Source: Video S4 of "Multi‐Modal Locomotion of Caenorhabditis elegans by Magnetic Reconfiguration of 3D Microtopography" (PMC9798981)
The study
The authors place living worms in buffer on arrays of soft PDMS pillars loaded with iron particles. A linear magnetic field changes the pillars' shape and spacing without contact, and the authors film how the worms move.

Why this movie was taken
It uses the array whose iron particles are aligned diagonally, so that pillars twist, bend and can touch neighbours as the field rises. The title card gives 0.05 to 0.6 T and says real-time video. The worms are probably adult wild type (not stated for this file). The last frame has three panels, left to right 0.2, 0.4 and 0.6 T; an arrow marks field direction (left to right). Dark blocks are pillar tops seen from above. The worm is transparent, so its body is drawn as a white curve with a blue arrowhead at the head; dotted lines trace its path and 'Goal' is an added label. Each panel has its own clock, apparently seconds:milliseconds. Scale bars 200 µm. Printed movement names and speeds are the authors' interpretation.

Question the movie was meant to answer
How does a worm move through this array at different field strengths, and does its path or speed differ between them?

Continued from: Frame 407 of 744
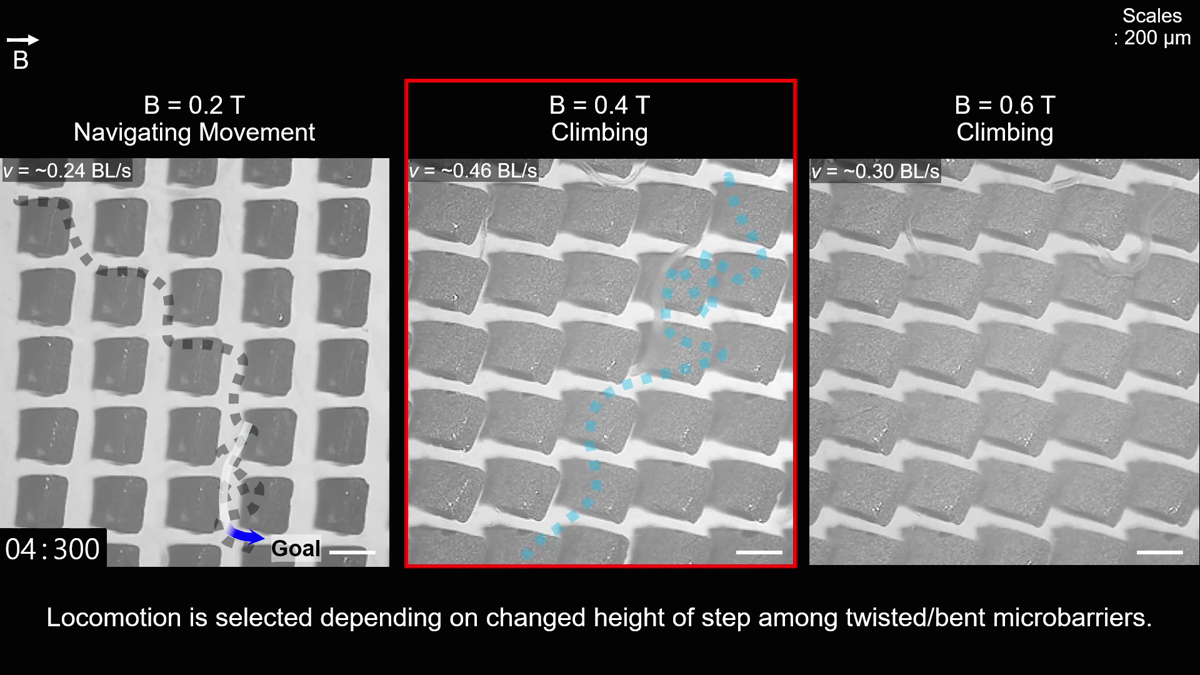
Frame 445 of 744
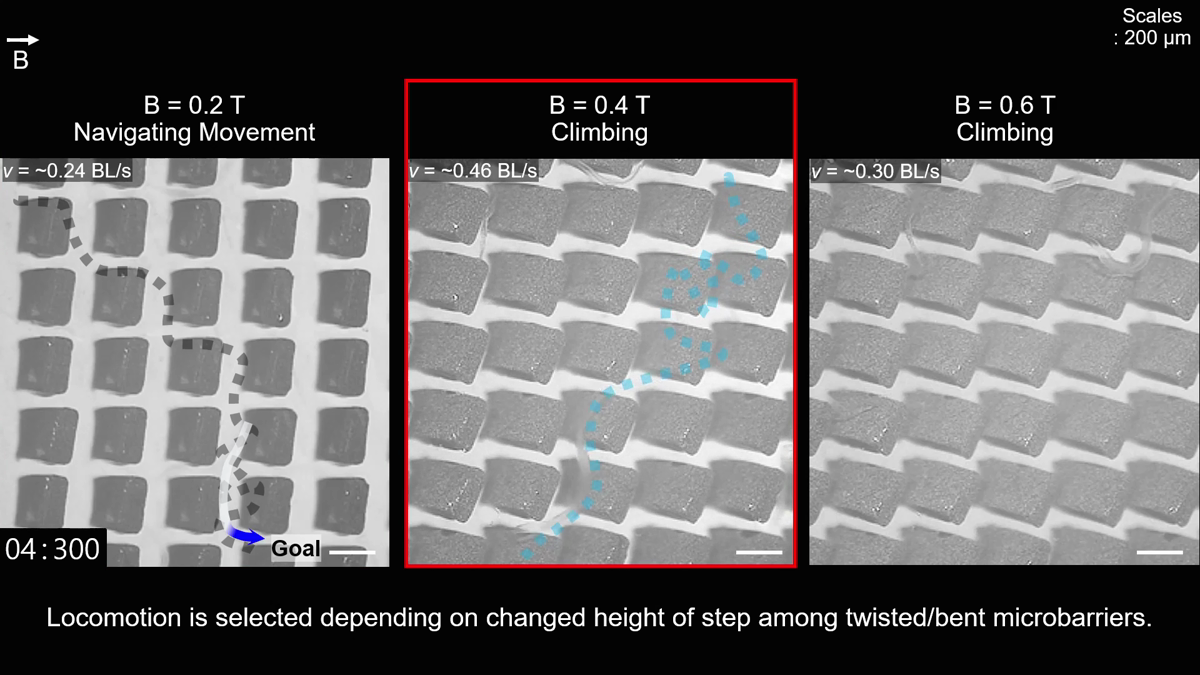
The worm at 0.4 T is crawling steadily forward, its trunk following the route its front end has just opened. It leaves the third row, runs about one pillar width along the next lane, bends around a pillar corner, then crosses the fourth and fifth rows near the joined seams. The corner bend stays almost fixed on the array while the body slides through it, so it passes tailward along the animal. That is strong evidence against drift, with B-type motor neurons probably sustaining the wave. Pillar edges or seams probably limit slip.

This worm combines row crossing with short lane runs. Pale body over closed rows still favours climbing, although a seam groove could guide it.

Similar poses return after roughly 32 to 36 frames, about 1.1 s, displaced by two rows and one column, so each cycle carries it about 0.7 mm. The bending is slower than in the slipping part of the 0.2 T run, yet each bend gains far more ground. The front advances at roughly 0.65 mm/s without visible reversal.

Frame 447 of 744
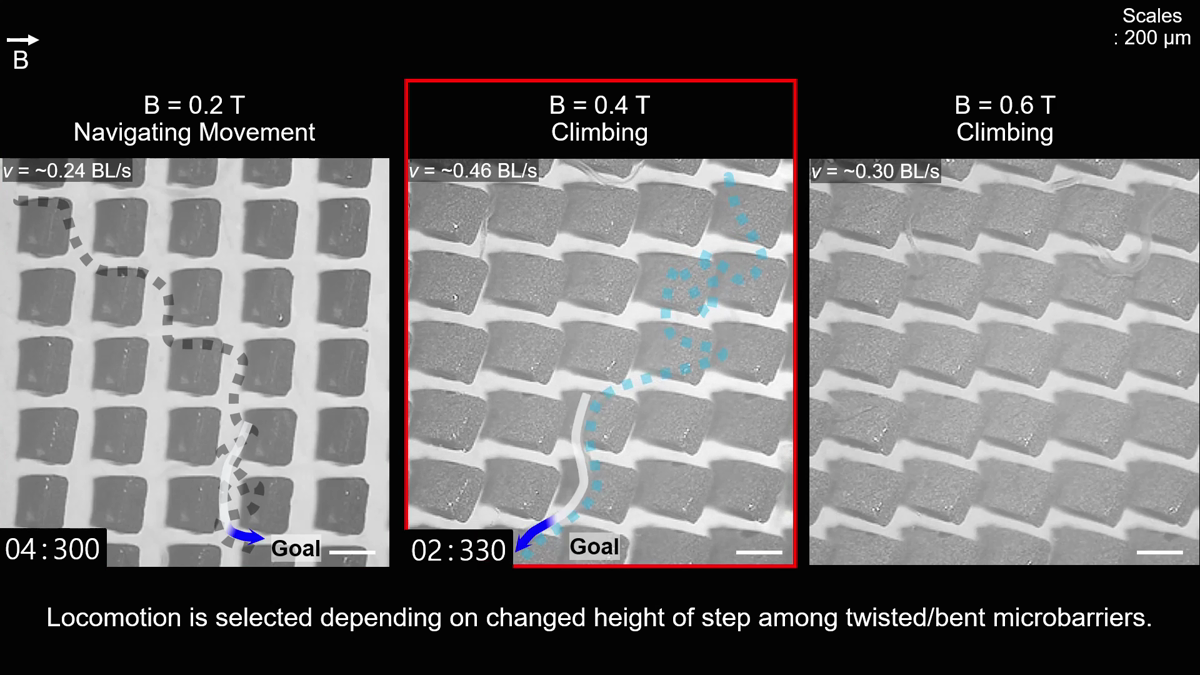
The worm at 0.4 T ends its run still extended head-first, with no visible new stride: the authors have added an outline of its final pose. The body forms a shallow S, crossing two joined rows and angling into the next lane, a shape that fits forward undulation under B-type motor drive. Its trunk follows the recessed-looking seam between neighbouring pillars, so the low step may act as a guide and foothold, and true climbing height remains inferred.

The clock reads about 2.33 s, which again matches the roughly 68 to 70 frames of movement at 30 frames per second. From starting to final head position the worm moved about 1.5 mm, so its net rate is about 0.64 mm/s, twice that at 0.2 T. The printed 0.46 BL/s then implies a body near 1.4 mm, close to the 1.3 mm implied at 0.2 T, so the printed speeds may come from these same runs even though the outlined bodies are shorter. With one timed run each, better traction and individual vigour cannot be separated.

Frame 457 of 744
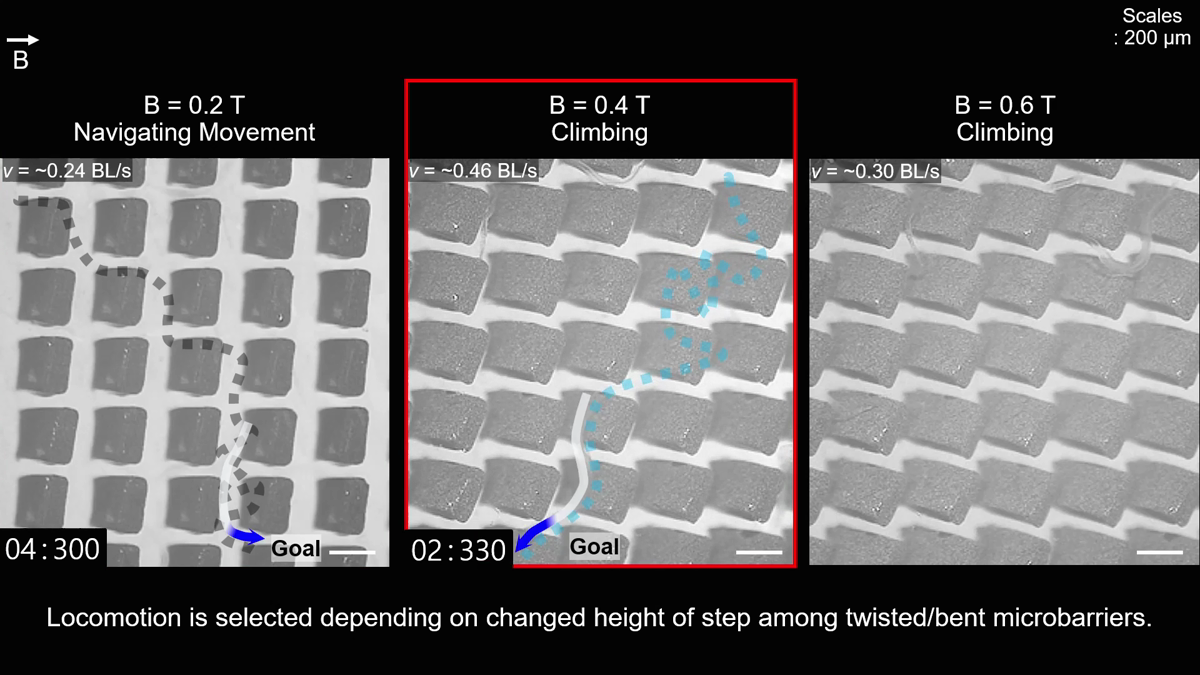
The worm at 0.4 T makes no movement here: its outlined body, clock (2.33 s) and path are unchanged, so this is a held end frame and not a pause in its motor rhythm. The worms at 0.2 and 0.6 T are held too.

The finished path divides the run into two parts. Over the second and third rows the dots loop across the middle of pillar tops, whereas lower down they form a single, fairly direct line along a lane and then near the seams. Since the trunk kept advancing through the looped part, the dots probably record wide head swings and not a retreat. The worm may have been exploring the broad tops before its bends settled near edges that its trunk could push against. Its trunk crossed even these early rows near the seams, so a groove or foothold there may have helped throughout. Whether touch steered the swings cannot be told from posture.

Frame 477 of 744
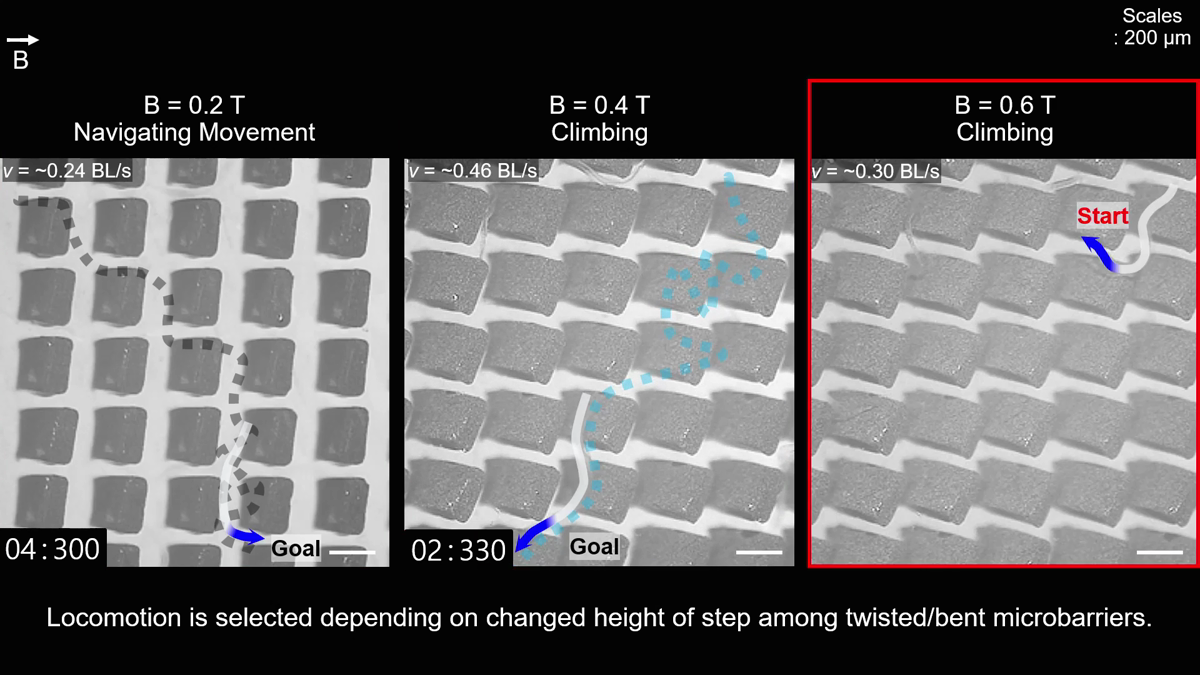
The worm at 0.6 T has not moved yet; the authors have traced its starting pose and marked its head, so its motor rhythm is still untested. Its trunk comes from the upper lane, crosses the first row, and makes a U-bend on the edge of the second row. The head then points back over the lane toward the first row, roughly against the field.

Before tracing, the pale body was visible over the dark tops, which favours lying above them. The U spans a lane and matches no single pillar edge, so one-sided muscle contraction probably sets it, as in a deep head swing or turn. Both climbing runs start with the head curled back, but two worms cannot show a field response.

The traced body is about 0.65 to 0.7 mm. If the 1.3 to 1.4 mm length implied by the earlier runs applies here, the printed 0.30 BL/s predicts about 0.4 mm/s, between the other two runs.

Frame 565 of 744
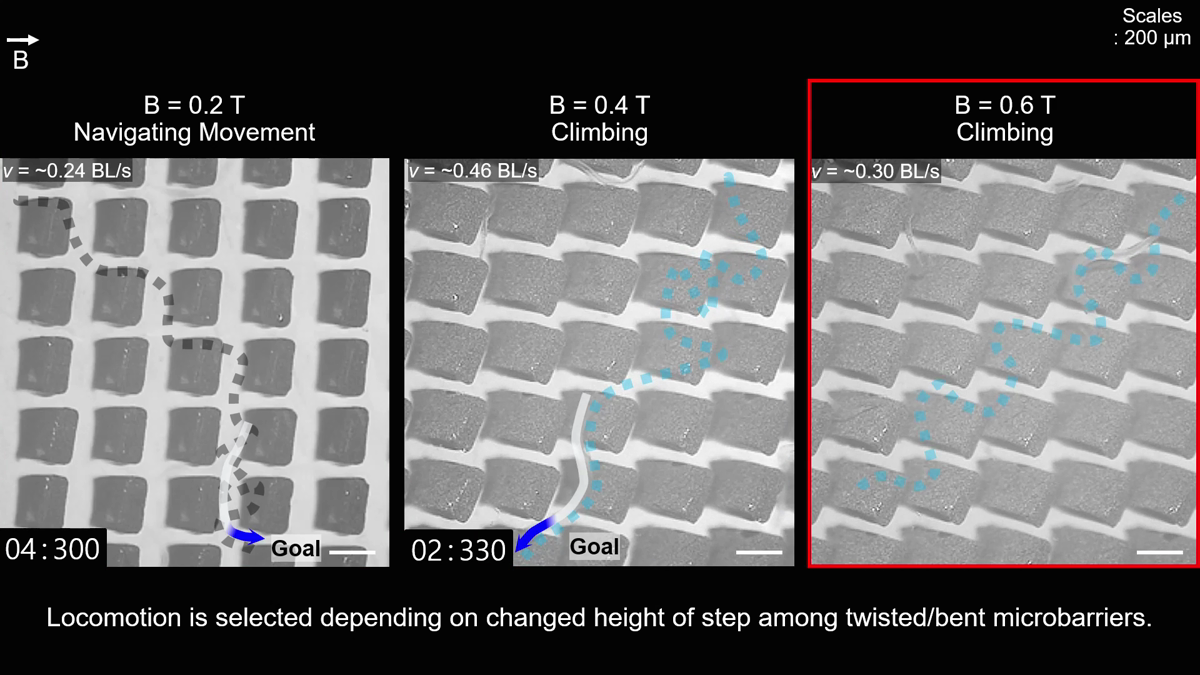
The worm at 0.6 T has started to crawl. It opens its U-bend and draws its trunk off the first row into the next lane, until the rear follows where the middle of the body had been. The pale body then lies along the upper edge of a second-row pillar, with its front turning over that row near a seam. Re-bending while sliding along its own track fits active forward undulation better than drift, probably under B-type motor drive. The edge may also serve as a foothold.

So far, "climbing" again mixes lane following with row crossing. The authors' path predicts a regular staircase, about one row down and one column against the field per step, without the loops drawn at 0.4 T. That could reflect seams guiding each bend, or simply this worm's own wave.

Other faint forms behave differently while this worm moves: a strand to one side stays fixed and may be inert or quiescent, whereas a curved body in the uppermost lane shifts slowly, so it is probably another living worm.

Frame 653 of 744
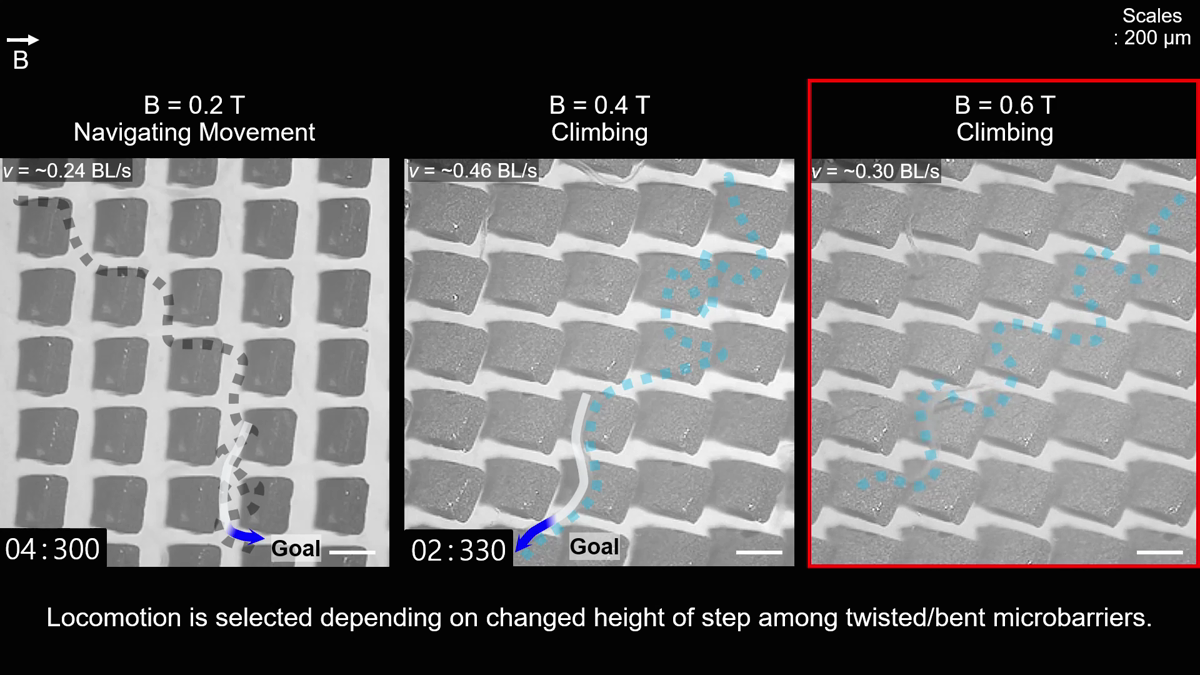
The worm at 0.6 T is crawling forward in a regular staircase: it slides along the upper edge of one pillar, bends over that row close to the seam, then repeats this on the next row, one column farther against the field. Its rear takes nearly the same bends as its front, so each stays close to its place on the array while passing tailward along the body. That supports a sustained wave under B-type drive with modest slip, without visible reversal.

The same pose recurs roughly every 40 frames, 1.3 s or 0.75 Hz, closer to the 0.5 Hz of agar crawling than to the 1.5 Hz of free swimming (PMC2430527). Each cycle carries it one row and one column, about 0.46 mm, against about 0.7 mm at 0.4 T, so a shorter advance per wave is a larger part of its lower speed than a slower rhythm. Matching step and wave length suggests that pillar edges set the bends, probably reinforced by proprioception, though the worm's own wave could simply match the spacing.

Net progress is roughly 0.35 mm/s, close to the 0.4 mm/s expected. The form in the uppermost lane fades from view, which fits a moving animal.

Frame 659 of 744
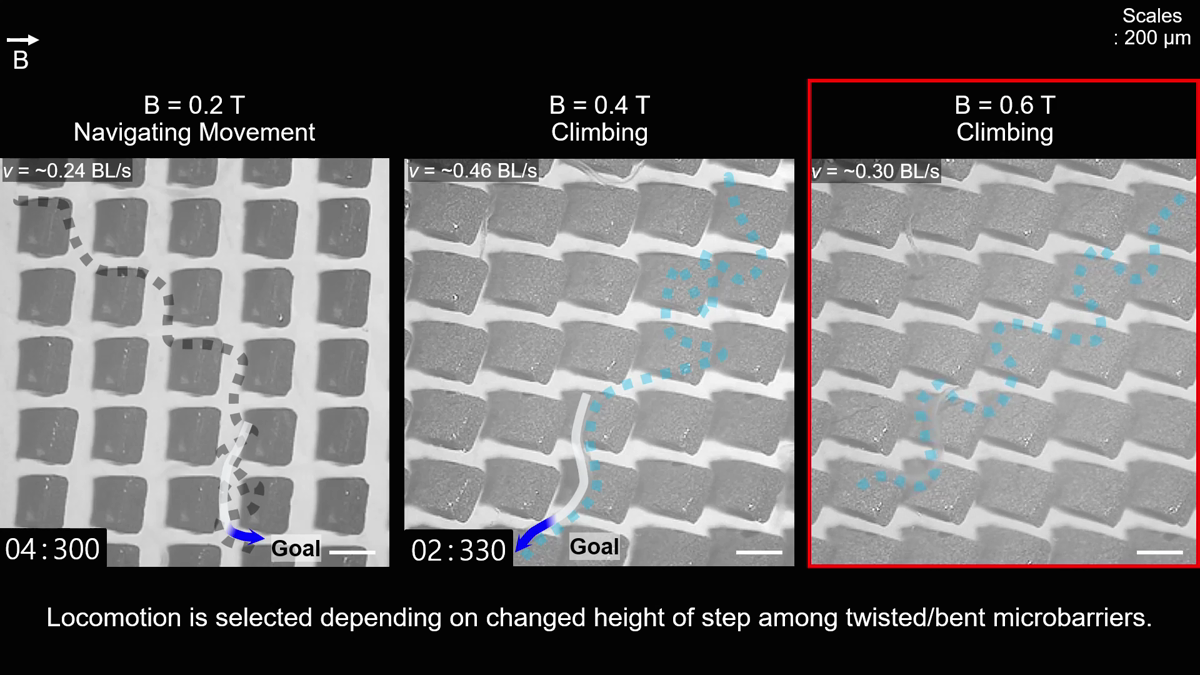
The worm at 0.6 T is still crawling forward, and its tail is now being drawn into the bend its front has already made. The thin rear end shortens by roughly 0.1 mm along the lane above the fourth row, while the pale trunk shows more clearly down over that row, across the next lane and into a curve on the fifth row. The faint tail is too indistinct over six frames to give a speed, but no reversal is visible.

The trunk now crosses the fourth row about a body width inside the dotted path, and inside where it first lay. The worm is therefore cutting the bend with some sideways slip as the rear is pulled through, so a body sliding exactly along its own track should not be overstated. Pale body over the dark top still favours climbing. B-type neurons are probably still sustaining the wave, although six frames cover only a fraction of a cycle.

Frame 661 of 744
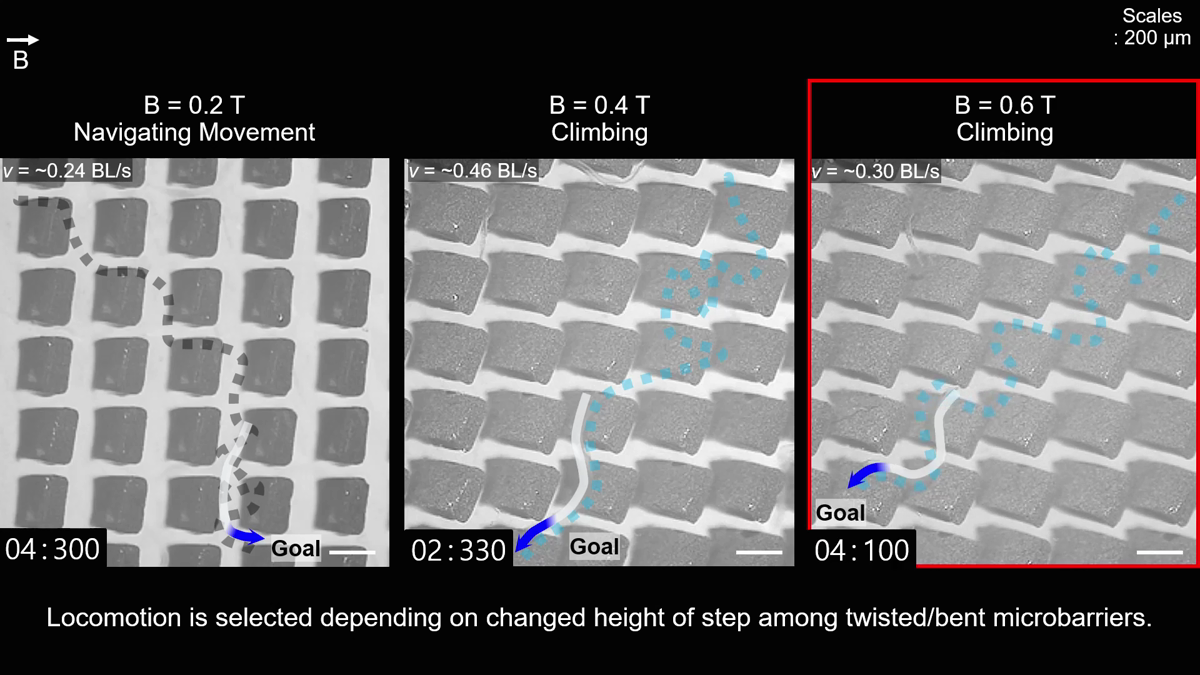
The worm at 0.6 T finishes its run still heading forward. No fresh stride shows, because the authors have only drawn its final pose, but the S-curve continues the staircase: the rear lies at the lane, the trunk crosses the fourth row, and the front bends along the fifth row, where the head passes a seam onto the next pillar against the field. That fits an uninterrupted forward wave under B-type motor drive. The outlined trunk sits about a body width inside some of the dots, in keeping with the corner cutting already seen.

The clock reads 4.1 s, matching about 120 frames of movement at 30 frames per second. From starting to final head position the worm moved about 1.5 mm, or 0.37 mm/s, slightly above the 0.31 mm/s at 0.2 T and little over half the 0.64 mm/s at 0.4 T. The printed 0.30 BL/s then implies a body near 1.2 mm, so all three printed speeds fit these runs with a length of about 1.2 to 1.4 mm. With one timed run each, the peak at 0.4 T could reflect traction, route or individual vigour.

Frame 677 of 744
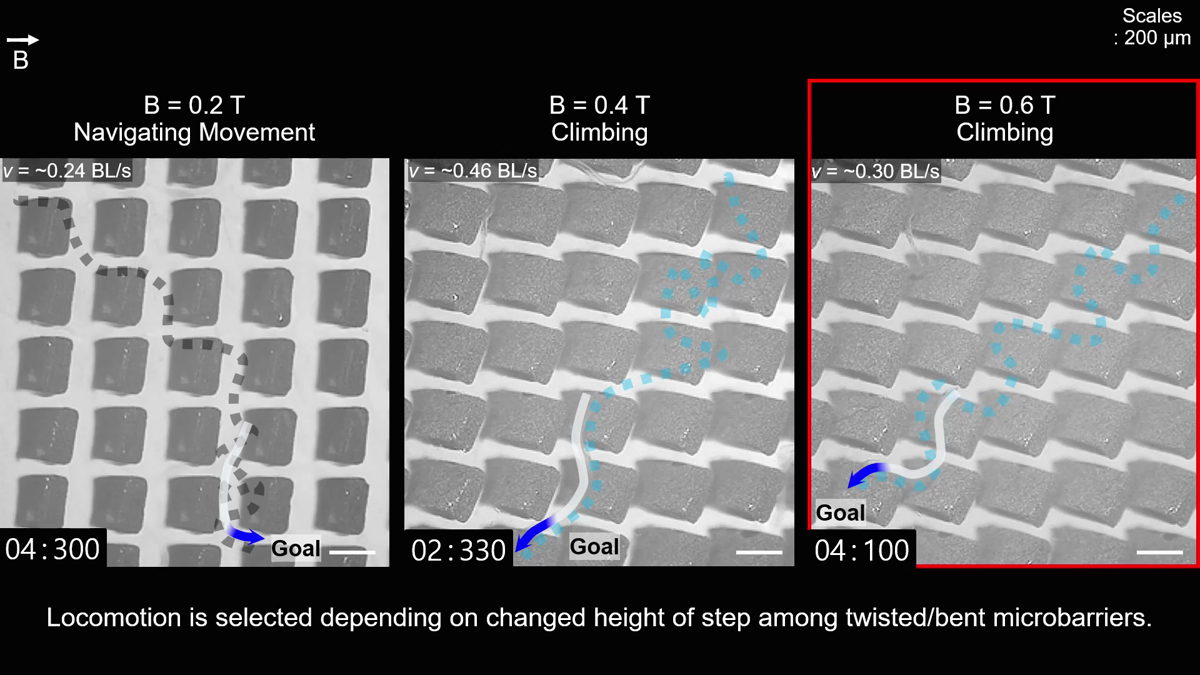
The worm at 0.6 T does not move over this interval: its outlined body and 4.1 s clock are unchanged. This is a held end frame, so it says nothing about whether the motor rhythm continued. The other two worms are held as well.

The finished runs do allow a comparison. The heads end 1.3, 1.5 and 1.5 mm from their starts at 0.2, 0.4 and 0.6 T, so the higher net rate at 0.4 T comes mainly from its shorter time. That worm gained about two rows per wave, where the worm at 0.6 T gained one, and its rhythm was only slightly faster. Firmer footing, a longer wave or a more vigorous animal could each explain this. The worm at 0.2 T lost most time in its last cross-lane, where it bent fastest but slipped.

The change in mode matches lane closure: flank-guided threading where cross-lanes are open, row crossing where pillars join. The worm at 0.2 T moved sideways with the field and the other two against it. Seam geometry, starting heading or chance could explain this, so three animals cannot show magnetic sensing.

